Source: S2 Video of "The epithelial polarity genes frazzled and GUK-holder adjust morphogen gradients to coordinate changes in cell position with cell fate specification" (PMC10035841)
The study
The authors study the early Drosophila embryo at cellularization, when membranes extend inward between the nuclei on the embryo surface. They ask how cell positions and densities along the dorso-ventral axis relate to the morphogens that specify cell fate.

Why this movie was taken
It follows individual cells on the dorsal surface of a live embryo expressing E-Cadherin (Shotgun) tagged with GFP, which labels cell contours. It is one field shown twice in sequence, not side by side. First part: GFP channel in green, with the segmented surfaces of seven cells filled in white. Second part: segmentation of all membranes as black outlines on white, with seven cells each in its own colour (yellow, magenta, orange, green, blue, red, grey); the colours only identify cells. The methods give confocal Z-stacks at 3-min intervals for about 1 to 1.5 h, starting right before cellularization; whether every time point is shown is unsure. No clock, scale bar or axis orientation is visible in the frames seen.

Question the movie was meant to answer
What happens, if anything, to the surface area, shape and position of individual dorsal cells over this period?

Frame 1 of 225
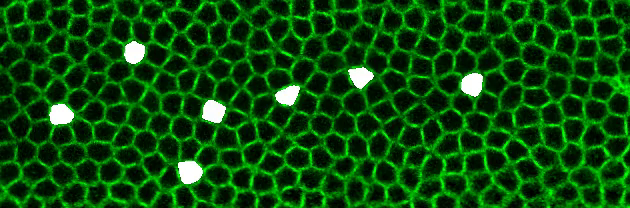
The dorsal surface of this fly embryo is turning from a syncytium into an epithelium. During interphase of nuclear cycle 14, about 6,000 nuclei sit beneath one shared plasma membrane. Membrane furrows, fed by exocytosis and guided at their tips by actomyosin, grow inward between the nuclei over roughly an hour, making columnar cells that stay open to the yolk at their base until late. E-Cadherin-GFP marks the lateral membranes where neighbours adhere; from other work, it is gathered into apical junctions that transmit tension. Dorsal cells lie where nuclear Dorsal is lowest and BMP signalling will peak, specifying amnioserosa and dorsal ectoderm. Because cells read morphogens by position, any change in packing would alter how many cells occupy each fate domain. Seven cells, filled by segmentation, are followed to test this.

At this point the cells form a closed, fairly even sheet: E-Cadherin outlines nearly every one as a compact, rounded four- to six-sided polygon, with no consistent elongation. The tracked cells have broadly similar areas, though one is smaller and more wedge-shaped. No mitotic rounding is evident, which fits early cellularization, but a surface view cannot show furrow depth. This is the baseline for area, shape and position.

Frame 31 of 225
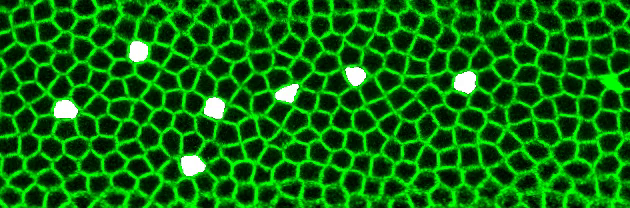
The dorsal cells are building up their adhesive contacts while their surfaces begin to shrink. E-Cadherin brightens steadily along nearly every border, and faint or patchy edges become continuous. The cells are probably delivering and stabilising cadherin on the new lateral membranes as furrows deepen, as known from other work on cellularization, though a shift in focal plane or fluorophore maturation could add to the rise.

The sheet contracts at the same time: the outermost tracked pairs come about 3% closer lengthwise and 4–5% crosswise in small steps, cells at the two ends of the field move toward each other, and all seven tracked cells lose area. The filled areas fall by some 6–19%, partly because the borders thicken, but cells measured border to border between them also lose about 8%. About the same number of cells lies between the tracked ones throughout, so the sheet crowds by each cell getting smaller. A section shift on a curved embryo could add to this. Cells stay compact, the wedge-shaped one remains wedged, and I see no division, extrusion or clear rearrangement.

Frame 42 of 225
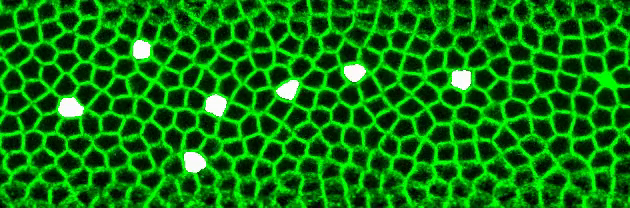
The dorsal sheet is still packing more tightly, slowly and without visible rearrangement. The tracked cells farthest apart along the embryo's presumed long axis draw about 2% closer, while the pair most separated across it closes by only about 1%. The convergence is gradual, on top of a small drift of the whole field.

Individual cells respond unequally: the tracked end cell beyond the row and the tracked cell on one flank each shrink by about 15%, while the wedge-shaped cell becomes plumper and its neighbour keeps its area as it broadens. Neighbours are probably trading some area as junctional tension rebalances, though segmentation noise contributes. The trade does not balance out: the typical cell is about 4% smaller, so the sheet as a whole is contracting. In the enlarged region cells keep the same neighbours while adjusting edge lengths, so compression fits better than intercalation.

Diffuse E-Cadherin signal spreads over cells on both flanks, probably because the section there grazes their apical caps. A more superficial section through a convex sheet should spread cells apart, so this weakly favours real crowding over the focal explanation raised earlier. What drives it is not visible; contraction within the cells and forces from outside this field are both possible.

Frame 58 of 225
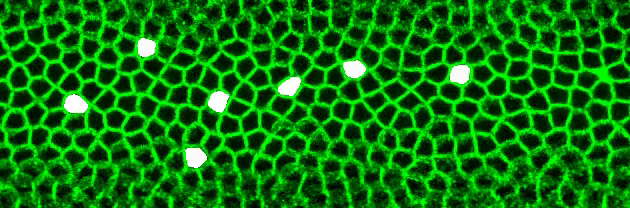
The dorsal cells keep crowding together slowly: the tracked cells farthest apart along the embryo move about 1–2% closer and those farthest apart across it about 2–3%, superimposed on a drift of the whole sheet toward one flank. Lengthwise narrowing continues across successive time points without a sudden jump. Single cells gain or lose a little area, but the typical cell between the tracked ones shrinks by about 4% while the number of cells there hardly changes. The wedge-shaped cell remains wedged, and I see no clear neighbour exchange or division. The sheet is therefore probably contracting while its junctional network stays intact.

Granular, diffuse E-Cadherin spreads inward on the flank opposite the drift and appears in a small mid-field patch, where the section probably grazes apical membrane. Slight embryo rolling or uneven surface height could produce this and foreshorten the crosswise spacing, so the lengthwise approach is the safer evidence for crowding. An intensely labelled, star-shaped patch wedged among cells near one end also narrows. It is filled with E-Cadherin signal, so it is probably a small, strongly labelled apical surface that its neighbours are squeezing shut or that is sinking out of the plane, and not an empty gap.

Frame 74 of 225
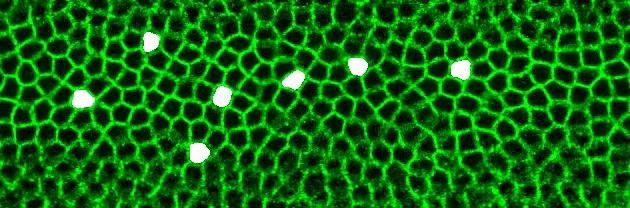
The dorsal sheet is still compressing, but now mostly along the field's length, presumably the embryo's long axis. The tracked cells farthest apart lengthwise close by about 1.6% in two similar steps, shared over several gaps, while the widest crosswise spacing stays about the same. This weakens my earlier reading of roughly isotropic crowding; some of the crosswise approach may have been tilt.

Several tracked cells fit this by becoming narrower lengthwise without lengthening much crosswise, as does a rounded untracked cell near one end, though the differences are close to segmentation error. Around the tracked end cell, neighbours keep their contacts, so the cells are probably absorbing compression by changing shape, not by intercalating.

E-Cadherin borders become thinner and dimmer at the end of the interval, reversing part of the earlier rise. Cadherin may be redistributing in depth, but a shifted section or bleaching is as likely. The star-shaped bright patch shrinks to a point and is gone by the end, with its neighbours now meeting there, so its surface has either closed or left the plane.

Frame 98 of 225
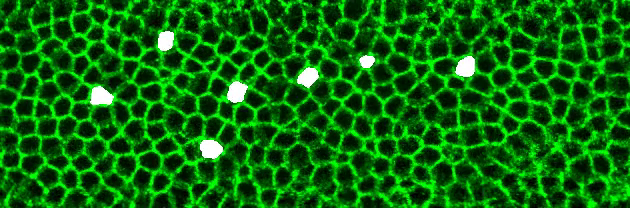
The dorsal sheet is compressing faster along its length, and the cells are now sharing the loss of area very unequally. The tracked end cells draw about 3.5–4% closer, with later steps larger than the first. Most movement comes from one end, whose cells advance several times farther than those at the other, so this is more than uniform drift. The widest crosswise spacing also closes by about 2–3%, so the earlier pause was not lasting.

One tracked cell in the row shrinks step by step to roughly half its area. The others do not contract alike: the wedge-shaped cell becomes more compact, while others change only modestly. A sustained loss this large exceeds the earlier flicker. The cell is probably constricting apically or being squeezed by neighbours, although narrowing only at this depth is possible.

Some junctions blur near the crowded end while cells on the adjacent flank sharpen, probably reflecting uneven apical heights and tilt. I see no clear division or extrusion.

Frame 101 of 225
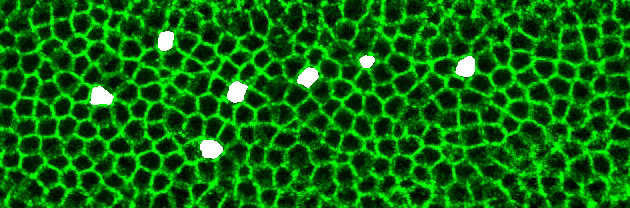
The dorsal sheet shows no measurable change here. All seven tracked cells keep their positions, outlines and areas, including the one that had shrunk to about half its size, and the surrounding cells keep the same neighbours and junction lengths. Even the fine granular E-Cadherin signal matches, so this is almost certainly the same time point held on screen rather than a real pause in compression.

That affects how the earlier changes should be read: the small cell's step-by-step shrinkage may simply reflect sampling minutes apart, and cannot be taken as pulsed, ratchet-like constriction, which is known from other tissues such as the ventral mesoderm. The small cell borders cells whose E-Cadherin is diffuse and whose edges are indistinct, so local differences in apical height remain a plausible part of its apparent area loss, alongside constriction or squeezing by neighbours.

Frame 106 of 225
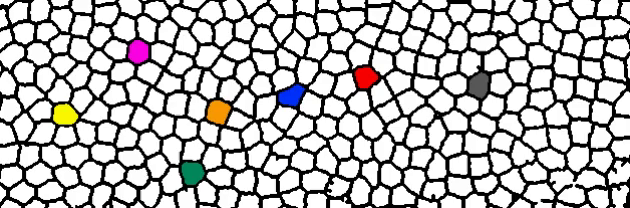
The embryo has not relaxed. The movie has restarted, now as a segmented map of every cell's membrane, at a time point apparently just before the one that opened the first pass: the cells have their earliest arrangement, slightly wider spaced and displaced by a small drift. The apparent re-expansion is therefore not biology. The cell that had shrunk to less than half its starting area is full-sized again, and the wedge-shaped cell has its early form.

Read in the true order, early to late, the dorsal sheet contracts by about 12% between the outermost tracked cells lengthwise and 10–11% crosswise, roughly a fifth of the area they span. The net crowding is thus nearly isotropic, although tilt may contribute crosswise. It is general: in the first pass the other six tracked cells also lost some 13–28% of their filled area, and the tissue between them holds about the same number of cells before and after. It is also uneven, since the gap between the wedge-shaped cell and the cell that shrank closed by about 20%, while the wedge-shaped cell's gap on its other side hardly changed. Local differences in tension or stiffness probably set who yields.

The cells here tile the surface as compact polygons without gaps, so smaller cells mean higher local density.

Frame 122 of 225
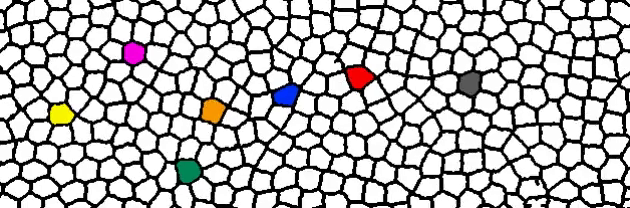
The dorsal sheet is passing again through the start of its contraction, now visible across all its cells: it first shifts almost as a unit, then contracts slightly. In the first change nearly all tracked cells move the same way by a similar amount, which is mostly drift and brings the sheet to the state that opened the first pass. In the next, which repeats the first pass's earliest step, the cells at one end of the row move inward while those at the other keep their place, and the lengthwise spacing ends about 1–1.5% shorter than at the restart. The widest crosswise spacing closes by about 3%.

The cells do not yield alike. The typical cell between the tracked ones becomes about 6% smaller, and most tracked cells lose a little area, but the one beyond the wedge-shaped cell broadens lengthwise into a pointed shape. Enlarged cells keep their neighbours and adjust edge lengths, so small changes in size and shape probably absorb the strain without intercalation.

Broken outlines along one flank become mostly continuous, fitting the E-Cadherin build-up seen earlier, although better focus there could do the same.

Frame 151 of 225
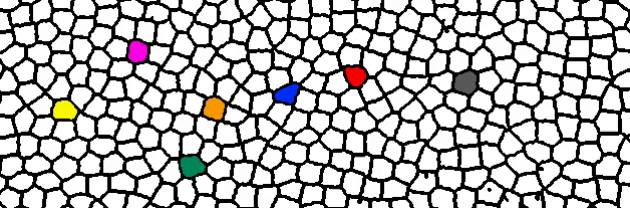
The dorsal sheet keeps contracting as a whole, with extra strain in one small region. The outermost tracked cells approach from both ends, shortening their spacing by about 2%, and the widest crosswise pair closes by a similar 2–3%. Between those ends untracked cells converge smoothly too, and the typical cell loses about 5% of its area. Along the tracked row, though, about half of the lengthwise loss lies between the wedge-shaped cell and the neighbouring tracked cell that ends at less than half its area: their gap shrinks by 5–6%, while the gaps flanking this pair change by about 1% or less.

That cell loses its broad point and becomes compact over successive steps, shedding perhaps a quarter of its area. The wedge-shaped cell flattens and loses area as well, while the tracked end cell beyond enlarges slightly. Higher apical tension or softer cells at this site could make it yield more, on top of a contraction shared across the sheet.

Away from this site, cells near one end keep their neighbours. Broken outlines on one flank probably reflect grazed apical membrane confusing the segmentation, not junction loss.

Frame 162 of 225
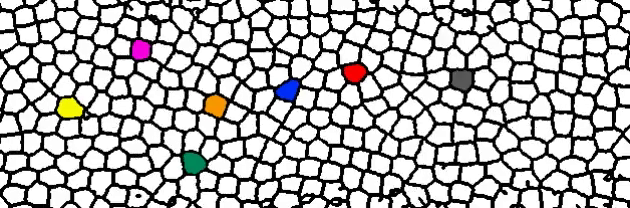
The dorsal sheet is still contracting lengthwise, with the strain now spread over more of the row. The outermost tracked cells draw about 2% closer in gradual steps, moving inward from both ends. The gap between the wedge-shaped cell and its shrinking neighbour again closes most in proportion, by about 3%, but the gap beyond the shrinking cell and the long one toward the other end close by 2–3% as well. Only the gap on the far side of the wedge-shaped cell barely changes. The weak site of the last interval therefore keeps yielding, without standing apart from the rest of the sheet. The widest crosswise spacing hardly changes.

Individual cells still respond differently: the end cell beyond the shrinking one and the tracked cell on one flank each lose about a fifth of their area, the shrinking cell swaps its point for a broader outline at similar area, and the wedge-shaped cell becomes plumper. This agrees with the early first pass. Probably tension shifts among neighbours while the sheet as a whole crowds.

Near the end away from the shrinking cell, cells adjust edge lengths without clear neighbour exchange, even at a persistent near-fourfold vertex. Fragmented outlines now line both flanks, matching the earlier diffuse E-Cadherin, so they probably mark grazed apical caps.

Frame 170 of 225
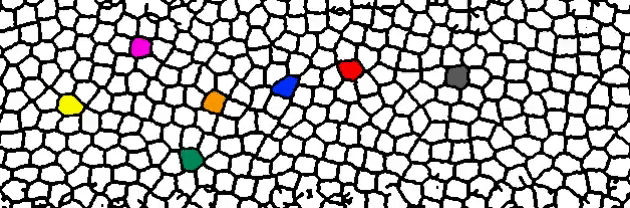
The dorsal sheet contracts lengthwise a little further while sliding toward one end. In what is probably a single sampled step, the two tracked cells at the end away from the shrinking cell keep their lengthwise positions, while cells farther along the row move progressively more toward them; untracked cells beyond the opposite end tracked cell move farthest, about half as far again as it does. The steady gradient across the field indicates strain on top of drift. It could be read as a push from that end, but it is what a sheet contracting throughout would also show if the embryo shifted at the same time, and in the preceding steps both ends moved inward. The outermost tracked cells come about 1% closer, with most of the loss on the two sides of the wedge-shaped cell. The widest crosswise spacing falls by 1–2%, close to segmentation error.

The wedge-shaped cell becomes more slanted, while the shrinking cell holds its area, so its loss is not continuous. Cells near the stationary end move together and keep nearly all their neighbours; the near-fourfold vertex shows no clear exchange. The sheet also drifts toward one flank, and outlines fragment farther inward along the opposite one, consistent with slight rolling and grazed apical caps.

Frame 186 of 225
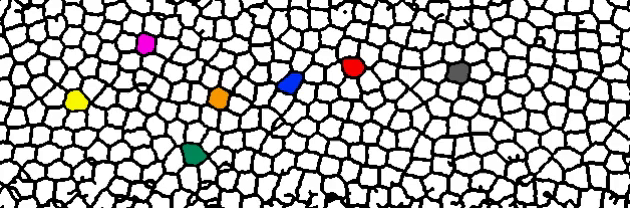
The dorsal sheet first slides, then contracts from both ends. In the first of two apparent sampled steps, nearly all tracked cells shift together, back along the field against the previous drift, those at the end away from the shrinking cell slightly farther; in the second, the two end cells move inward while the middle of the row barely moves lengthwise. Their spacing closes by about 1–1.5% and the widest crosswise spacing by a similar amount. Most of the lengthwise loss now flanks the shrinking cell, including the gap to the end cell beyond it. The reversal of the slide while spacing keeps closing favours contraction spread through the sheet, with local strain that moves about, over a push from one fixed end.

The shrinking cell resumes its loss of area in both steps, and the typical cell between the tracked ones loses about 5%. The tracked end cell away from it loses its point and rounds up, narrowing lengthwise, while it and nearby cells keep their neighbours across a near-fourfold vertex.

Tiny loops appearing mid-field probably come from segmenting grazed apical membrane rather than extruding cells.

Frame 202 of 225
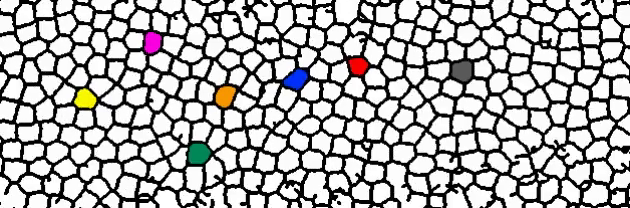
The dorsal sheet keeps shortening lengthwise but hardly loses area overall. Cells at the end away from the shrinking cell advance two to three times as far as those at the other end. In the first of two apparent sampled steps, drift dominates; in the second, the end cell beyond the shrinking one barely moves while its counterpart still advances. Their spacing closes by about 1.5%, but the widest crosswise spacing widens by about as much, so the area they span and the size of the typical cell stay nearly constant. This stage is a change of proportion within a net crowding that is nearly isotropic, although tilt could exaggerate the crosswise part.

Cells accommodate it differently. The shrinking cell loses about a sixth of its area, mostly in the second step, probably through constriction or squeezing. The tracked cell on the flank loses its point and shortens lengthwise, and the tracked cell at the advancing end reshapes its corners with its visible contacts intact, including at the near-fourfold vertex nearby.

Mid-field loops vanish, and broken flank outlines near the advancing end worsen and then largely close. This reversal supports grazed apical membrane and segmentation error over extrusion or junction loss.

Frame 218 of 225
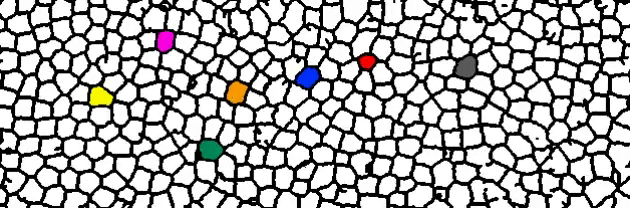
The dorsal sheet is now compressing at its fastest since the movie restarted. In two similar apparent sampled steps, the outermost tracked cells come about 3% closer lengthwise, roughly double the previous rate, matching the late acceleration in the first pass. Cells at the crowding end advance about four times as far as the far end cell, so strain is superimposed on drift. The widest crosswise spacing closes by only about 2%, partly perhaps through tilt.

The strain concentrates around the shrinking cell: the gaps on both sides close by about 5%, and it loses area in each step, while the wedge-shaped cell beside it becomes more compact. This cell is probably constricting or yielding to squeezing, although narrowing only at this depth remains possible. At the crowding end, the tracked cell becomes asymmetrically pointed while its visible neighbours stay in order. Late tissue movements outside the field could be pushing from that end, but this is a guess.

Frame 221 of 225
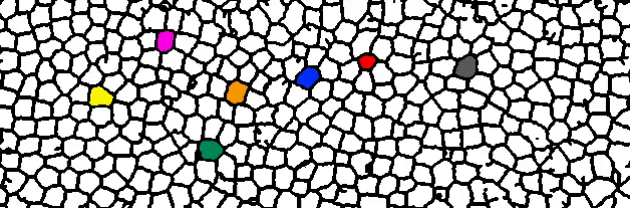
The dorsal sheet shows no measurable change here. All seven tracked cells keep their positions, outlines and areas, and the surrounding cells keep the same vertices and edges. Even the stray segmentation marks inside a mid-field cell are identical, so this is almost certainly one time point held on screen. The pause is no evidence that contraction has stopped: the last real steps were among the fastest, and the movie may simply end before the sheet settles.

The held state does show where the cells have arrived. They still tile the surface as mostly compact polygons without consistent elongation, and all seven tracked cells are smaller than at the restart, six by roughly 13–32% and the shrunken one by nearly 60%. The cells between them have shrunk too, in unchanged number, so local density is up by about a quarter: the dorsal cells have constricted as a group, unequally, without visibly breaking up the epithelium. A given stretch of dorsal surface at this depth now holds more cells, but no morphogen is imaged here, so any effect on fate is inference.

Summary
As the syncytial blastoderm cellularizes, membrane furrows partition its nuclei into cells, and E-Cadherin joins these into a tension-bearing sheet. Here the dorsal cells shrink together while the sheet remains a closed polygonal epithelium. The movie covers one period twice: frames 1–101 with E-Cadherin, then about 106–221 as segmentation, which starts one time point earlier. E-Cadherin borders strengthen by frame 31, then dim somewhat by frame 74, perhaps through focus or bleaching. By then the outermost tracked cells are about 7–8% closer in both directions; by the end they are 11–12% closer lengthwise and 9–10% crosswise, so the area they span falls by about a fifth. The number of cells inside that area stays the same, so density rises by about a quarter. The fastest lengthwise steps come late (frames 74–98 and 202–218). All seven tracked cells lose area, most of them 13–32%, but one falls by nearly 60%, and its gap to the wedge-shaped cell closes by about 20%. I saw no clear division, extrusion or lasting neighbour exchange. The second pass holds 15 distinct time points, so about 42 minutes if every 3-min sample is shown; the held frames are not pauses.

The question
The movie answers this largely. Area falls in all seven tracked cells and in nearly all the cells around them (frames 1 and 98; 106 and 218), so dorsal cells constrict as a group. Position changes as they converge, with the two ends of the field approaching each other while the sheet drifts. Shapes fluctuate: the wedge-shaped cell becomes plumper and others narrow, but the cells stay compact, without consistent elongation. Lengthwise contraction is the safer result, because rolling or tilt could foreshorten crosswise spacing. The pattern fits earlier whole-embryo work, in which nuclei flow from both poles toward the middle, more so dorsally, and mid-dorsal density rises before gastrulation (PMC1794437). This is one embryo at an uncertain depth, and neither cause nor effect on fate is shown.

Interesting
1. One tracked cell shrinks far more than the other six. It may constrict apically, be squeezed, or narrow only at this depth. The shrinkage is fairly certain, its cause is not, and a few untracked cells also lose around 40% or more. Imaging myosin, measuring volume through depth and laser-cutting its junctions would help separate these.

2. The loss of area is shared by almost every cell but unequally, and without exchange of neighbours. Cells may lengthen in depth as their surface shrinks, keeping volume. Confidence in the shared loss is good; the lengthening is a guess. Tracking every cell in curvature-corrected stacks, with area, height and neighbours, would test it.

3. Cells converge along the length of the field, while the end that moves more switches between steps (frames 162–170 against 186–218). That switch is probably drift, so the pattern fits contraction spread through the sheet at least as well as a push from one end, with moderate confidence. Whole-embryo light-sheet imaging could map the flow; ablating tissue beyond either end, or blocking contractility only in dorsal cells, could tell an outside force from an inner one.

